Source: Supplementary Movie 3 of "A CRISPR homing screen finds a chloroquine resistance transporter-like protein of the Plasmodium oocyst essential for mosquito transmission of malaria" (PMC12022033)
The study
The authors develop a CRISPR-based genetic screen for gene functions in the mosquito stages of the rodent malaria parasite Plasmodium berghei. They follow up one gene, crtl, which encodes a putative transporter, by comparing wild-type and crtl knockout oocysts, the cysts that grow on the midgut of the mosquito Anopheles stephensi.

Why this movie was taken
It is the wild-type reference at 8 days post infection, in a set that films wild-type and knockout oocysts at days 6 and 8. It shows one live oocyst on a dissected midgut, as a single greyscale panel; the image looks like transmitted light, but the contrast method is not stated. No fluorescent marker is shown. The highly refractile, bright granules are malaria pigment (hemozoin) crystals. The methods say oocysts were filmed over 30 s; there are 30 frames, so about 1 s per frame if evenly spaced (interval not stated). No clock or scale bar.

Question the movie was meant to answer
How are the pigment granules arranged in a wild-type oocyst at this age, and do they move, and if so how and where?

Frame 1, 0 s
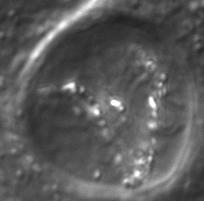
The parasite is a single oocyst growing on the mosquito's midgut, bounded by a smooth, rounded rim where its capsule meets the granular host tissue. An oocyst develops from one ookinete that crossed the gut epithelium and settled beneath the basal lamina. From other work, its nuclei divide repeatedly in a shared cytoplasm, which is later partitioned into sporozoites. Its hemozoin is a legacy of the blood stage: the parent gametocyte crystallised heme from digested haemoglobin. In P. berghei ookinetes the crystals lie in vacuoles (PMC3133641), and here they probably still do.

At day 8 this oocyst looks intact, with no sporozoites resolvable. Day 8 is when sporozoite formation is first detected in P. berghei (PMC6284103), so this oocyst could still be growing or just starting to partition; nuclei cannot be seen without a label. It holds its pigment in an ordered pattern: a curved chain runs along one side and ends in a cluster near the capsule, while a looser row crosses the middle, leaving much of the cytoplasm pigment-free. Such rows suggest that vesicles or cytoskeletal tracks confine the crystals. Blurred granules probably lie at other depths, so separate rows could join out of focus.

The film will test whether granules stay fixed, jiggle by Brownian motion within compartments, or travel along these rows. One frame cannot distinguish these.

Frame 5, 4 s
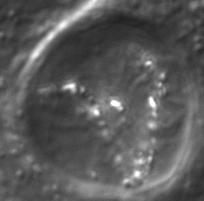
The oocyst holds most of its pigment in place while a few granules move locally. Over these 4 s, the side chain, the clusters near the capsule and the large granules of the middle row keep their positions and spacing. This suggests that those crystals are tethered, packed into shared vesicles or held by stiff surrounding cytoplasm.

Two isolated granules are freer. The one near the lower capsule shifts sideways, swings back and shifts again, ending fainter. The one beside the middle row sharpens at 1 s as it steps slightly away from the row, then fades, and by 4 s is a dim blur about a twentieth of the oocyst's width nearer the row, so it probably moves both sideways and in depth. Capsule and gut tissue stay still, so this is not drift of the whole sample. The reversing steps fit Brownian jiggling within a small fluid space better than steady transport, though 1 s sampling could miss brief directed runs.

At the upper end of the side chain, a granule becomes compact and brighter by 3 s without leaving its site. Its crystal probably rotated or came into focus. No granule has yet travelled along a row.

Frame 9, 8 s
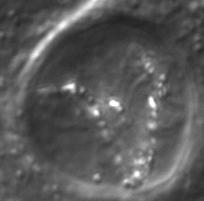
The oocyst still keeps most of its pigment anchored, while the loose granule near the lower capsule keeps wandering. It hardly moves from 4 to 5 s, steps mainly toward the pigment cluster and slightly toward the capsule by 6 s, jumps back inward by 7 s and returns most of the way by 8 s. The largest step, the inward jump, is about a fifteenth of the oocyst's width. These reversals strengthen the case for Brownian motion within a small fluid space, probably a vesicle or vacuole whose membrane is not visible. Its varying brightness fits tumbling or movement in depth. The granule beside the middle row stays dim and shifts only slightly.

At the upper end of the side chain, the compact granule breaks up into an arc, then by 8 s into at least two neighbouring spots. Several crystals probably share this site and rearrange or rotate there, so the earlier single-crystal reading may be too simple. The large granule in the middle row shifts slightly against its neighbours, suggesting a loose tether. The rest of the side chain and the capsule-side cluster hold their order, and no granule travels along a row.

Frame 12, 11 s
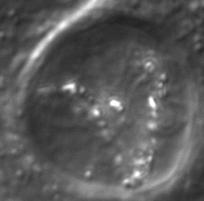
The oocyst keeps most of its crystals anchored while the loose granule near the lower capsule explores more space. It moves inward by 9 s, then takes two steps the same way, roughly parallel to the capsule and away from the pigment cluster, dimming at 10 s and brightening again by 11 s. The pair of steps covers about a fifteenth of the oocyst's width. Two like steps can occur by chance in Brownian motion, so they are not evidence for motor transport, but its fluid space must be at least this wide.

The granule beside the middle row reappears at 9 s and blurs again by 11 s with little sideways shift, supporting movement in depth at a confined site. At the upper end of the side chain, the spots dim at 10 s, then give one compact, ringed spot at 11 s. This reversal fits crystals tumbling or shifting in depth within a shared compartment, rather than a lasting breakup. No granule travels along either row.

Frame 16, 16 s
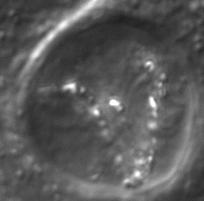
The oocyst still anchors nearly all its pigment, and the loose granule near the lower capsule gives up the direction it had taken. It dims by 12 s, appears as a blur closer to the capsule at 13 s, edges inward at 14 s, then lies back toward the pigment cluster by 16 s, about a twentieth of the oocyst's width away, as a faint, elongated spot. If this is the same granule, its earlier paired steps were probably chance. Diffusion in a fluid pocket fits better than sustained motor transport, with the changes in shape and brightness reflecting tumbling or movement in depth.

The granule beside the middle row sharpens at 12 s, blurs, partly returns at 14 s and fades again near the same site, as expected for confined motion through the focal plane. At the upper end of the side chain, the ringed spot becomes a hook by 16 s, so the crystals there keep reorienting in place. The side chain and middle row keep their order, and no granule moves between sites.

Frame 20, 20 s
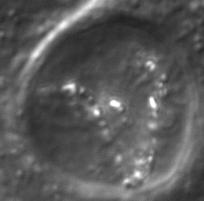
The oocyst keeps its two pools of pigment distinct: most crystals stay anchored, while the same two loose granules move in and out of view. The granule near the lower capsule condenses into a bright, compact spot at 17 s, slightly farther from the pigment cluster, leaves only a faint trace farther inward at 18 s, and cannot be followed with confidence by 20 s. It has probably moved in depth or tumbled rather than been lost, so its fluid space is likely deep as well as wide.

The granule beside the middle row sharpens at 17 s, blurs, reappears at 19 s about a thirtieth of the oocyst's width away, then fades again. Its pocket therefore lets it move sideways as well as in depth.

At the upper end of the side chain, the hook resolves into two touching lobes from 18 s, supporting at least two crystals turning within one compartment. The side chain, middle row and capsule-side cluster keep their order, with no transport along them.

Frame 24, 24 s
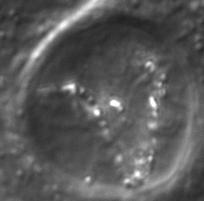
The oocyst probably brings its lower loose granule back into view, which supports the idea that the crystal had moved in depth or tumbled rather than been lost. No clear spot is visible there from 21 to 23 s, then a bright, compact granule appears against the inner side of the capsule at 24 s. Its identity is inferred because its path was unseen, but a fluid pocket reaching the oocyst's edge would explain both the absence and the return.

The granule beside the middle row brightens at 21 s, then takes two steps toward the outer end of that row, about a twentieth of the oocyst's width in all, fading by 23 s and barely visible there at 24 s. It therefore moves sideways and in depth together. At 24 s a diffuse glow returns on the flank of a neighbouring row granule, where one was present early in the film. The loose crystal's own faint spot is separate, so the glow more likely comes from a crystal attached to that neighbour turning or coming into focus.

At the upper end of the side chain, the two lobes become a hook again by 24 s, so those crystals keep turning reversibly in place. The anchored pigment holds its order, with no visible transport along the rows.

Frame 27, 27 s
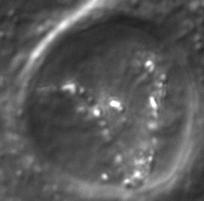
The oocyst's lower loose granule moves farther than before while the anchored pigment stays put. It dims slightly inward at 25 s, then takes two steps along the capsule toward the pigment cluster, ending bright at 27 s, about a tenth of the oocyst's width from its 24 s position. The last step, near a fifteenth of the width, is among its largest. It is moving back opposite to its run at 9 to 11 s, so wandering in a wide fluid space remains the better reading. Short motor-driven runs are not excluded, and the granule has not joined the cluster.

The granule beside the middle row is barely visible at 25 s, still displaced toward the outer end of the row, and returns at 26 to 27 s as a separate faint spot back near its usual site and slightly closer to its neighbour. The glow on that neighbour's flank is largely gone by 25 s, a brief change that fits an attached crystal turning or passing through focus.

At the upper end of the side chain, the hook becomes a compact spot with a small attached lobe, in keeping with crystals turning in place.

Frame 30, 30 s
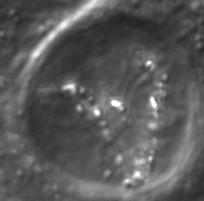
The oocyst ends the film with its pigment arranged much as it began: most crystals are anchored and two are loose. The lower granule does not continue toward the pigment cluster. It dims and backs off slightly by 28 s, moves inward and toward the cluster by about a twenty-fifth of the oocyst's width by 29 s, then barely shifts and stays faint. Losing its heading and fading again fits diffusion and movement in depth, and weakens the idea of a motor-driven run at 25 to 27 s.

The granule beside the middle row shifts toward its neighbour at 28 s, returns at 29 s, and is compact and bright by 30 s, so it remains confined. At the upper end of the side chain, the crystals dim at 29 s and form a hook again.

Over 30 s, no granule visibly travels along a row or joins another group. The rows therefore look like stable confinement, probably by vesicles or stiff cytoplasm, although slower transport would escape so short a film.

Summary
The oocyst stores hemozoin inherited from the blood-stage parasite, and at day 8 it keeps most of these crystals confined in a curved side chain, a cluster near the capsule and a looser middle row. These groups hold their order from 0 to 30 s, while the capsule and gut tissue stay nearly still.

A few crystals move locally. One near the lower capsule steps back and forth from 0 to 16 s and is lost from view around 20 s. It probably reappears against the capsule at 24 s, then shifts toward the cluster by about an eighth of the oocyst's width by 30 s, without joining it. Another, beside the middle row, repeatedly fades and sharpens while wandering within a patch about a fifteenth of the oocyst's width across, and is compact at 30 s. At the upper end of the side chain, crystals change between spots, lobes and a hook (for example 8, 16 and 24 s).

The pattern fits Brownian motion in fluid pockets beside firmly held pigment. The confining membranes or cytoskeleton cannot be identified here.

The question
The movie answers this for one oocyst in one plane. It clearly shows pigment in a curved chain, a looser row and a capsule-side cluster, with nearly the same order at 0, 16 and 30 s. Most granules do not travel. The lower granule wanders, as 0, 16, 24 and 30 s show, assuming it is the same crystal after the gap; another moves sideways and in and out of focus beside the middle row; and the upper crystals rearrange in place. None visibly travels along a row.

The companion films put this stillness in context. About 95% of granules here keep their local pattern over both 1 s and 10 s, against about 80% and 70% in the day 6 wild type, 57% and 40% in the day 6 knockout, and 70% and 55% in the day 8 knockout. This agrees with the authors' description of pigment becoming more stationary once sporogony begins, and of knockout granules moving in enlarged vacuoles. Each condition is one oocyst, and drift and focus changes in some films, including both day 6 ones, probably exaggerate the difference.

The cause of motion remains open: the lower granule's successive steps tend to reverse, which favours confined diffusion, but brief motor-driven runs could be missed.

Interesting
First, two loose granules move while close neighbours stay fixed, so the oocyst may contain both fluid pockets and stiff or crowded regions. I am fairly sure of the difference in mobility, but not of its cause. Faster tracking in three dimensions, with a membrane dye, would test whether free crystals lie in larger compartments.

Second, the crystals at the upper end of the side chain change shape without leaving their site, which could mean several crystals tumbling in one vesicle. I am moderately sure, since movement in depth could look similar. Polarised-light imaging could follow crystal orientation, and electron microscopy of the same oocyst could show whether they share a membrane.

Third, faint dark bands in the pigment-free zone between the side chain and the capsule change shape throughout (for example 0, 8, 16 and 24 s). This zone fluctuates two to three times more than quiet cytoplasm elsewhere, yet keeps its overall layout. The bands could be flexible membranes around a vacuole or early infoldings of the plasma membrane, whose retraction from the capsule is known to begin sporozoite formation (PMC7652392). I am fairly sure that they fluctuate, but my confidence in their identity is low. A plasma-membrane reporter combined with a fluid-phase or vacuole dye would separate these.

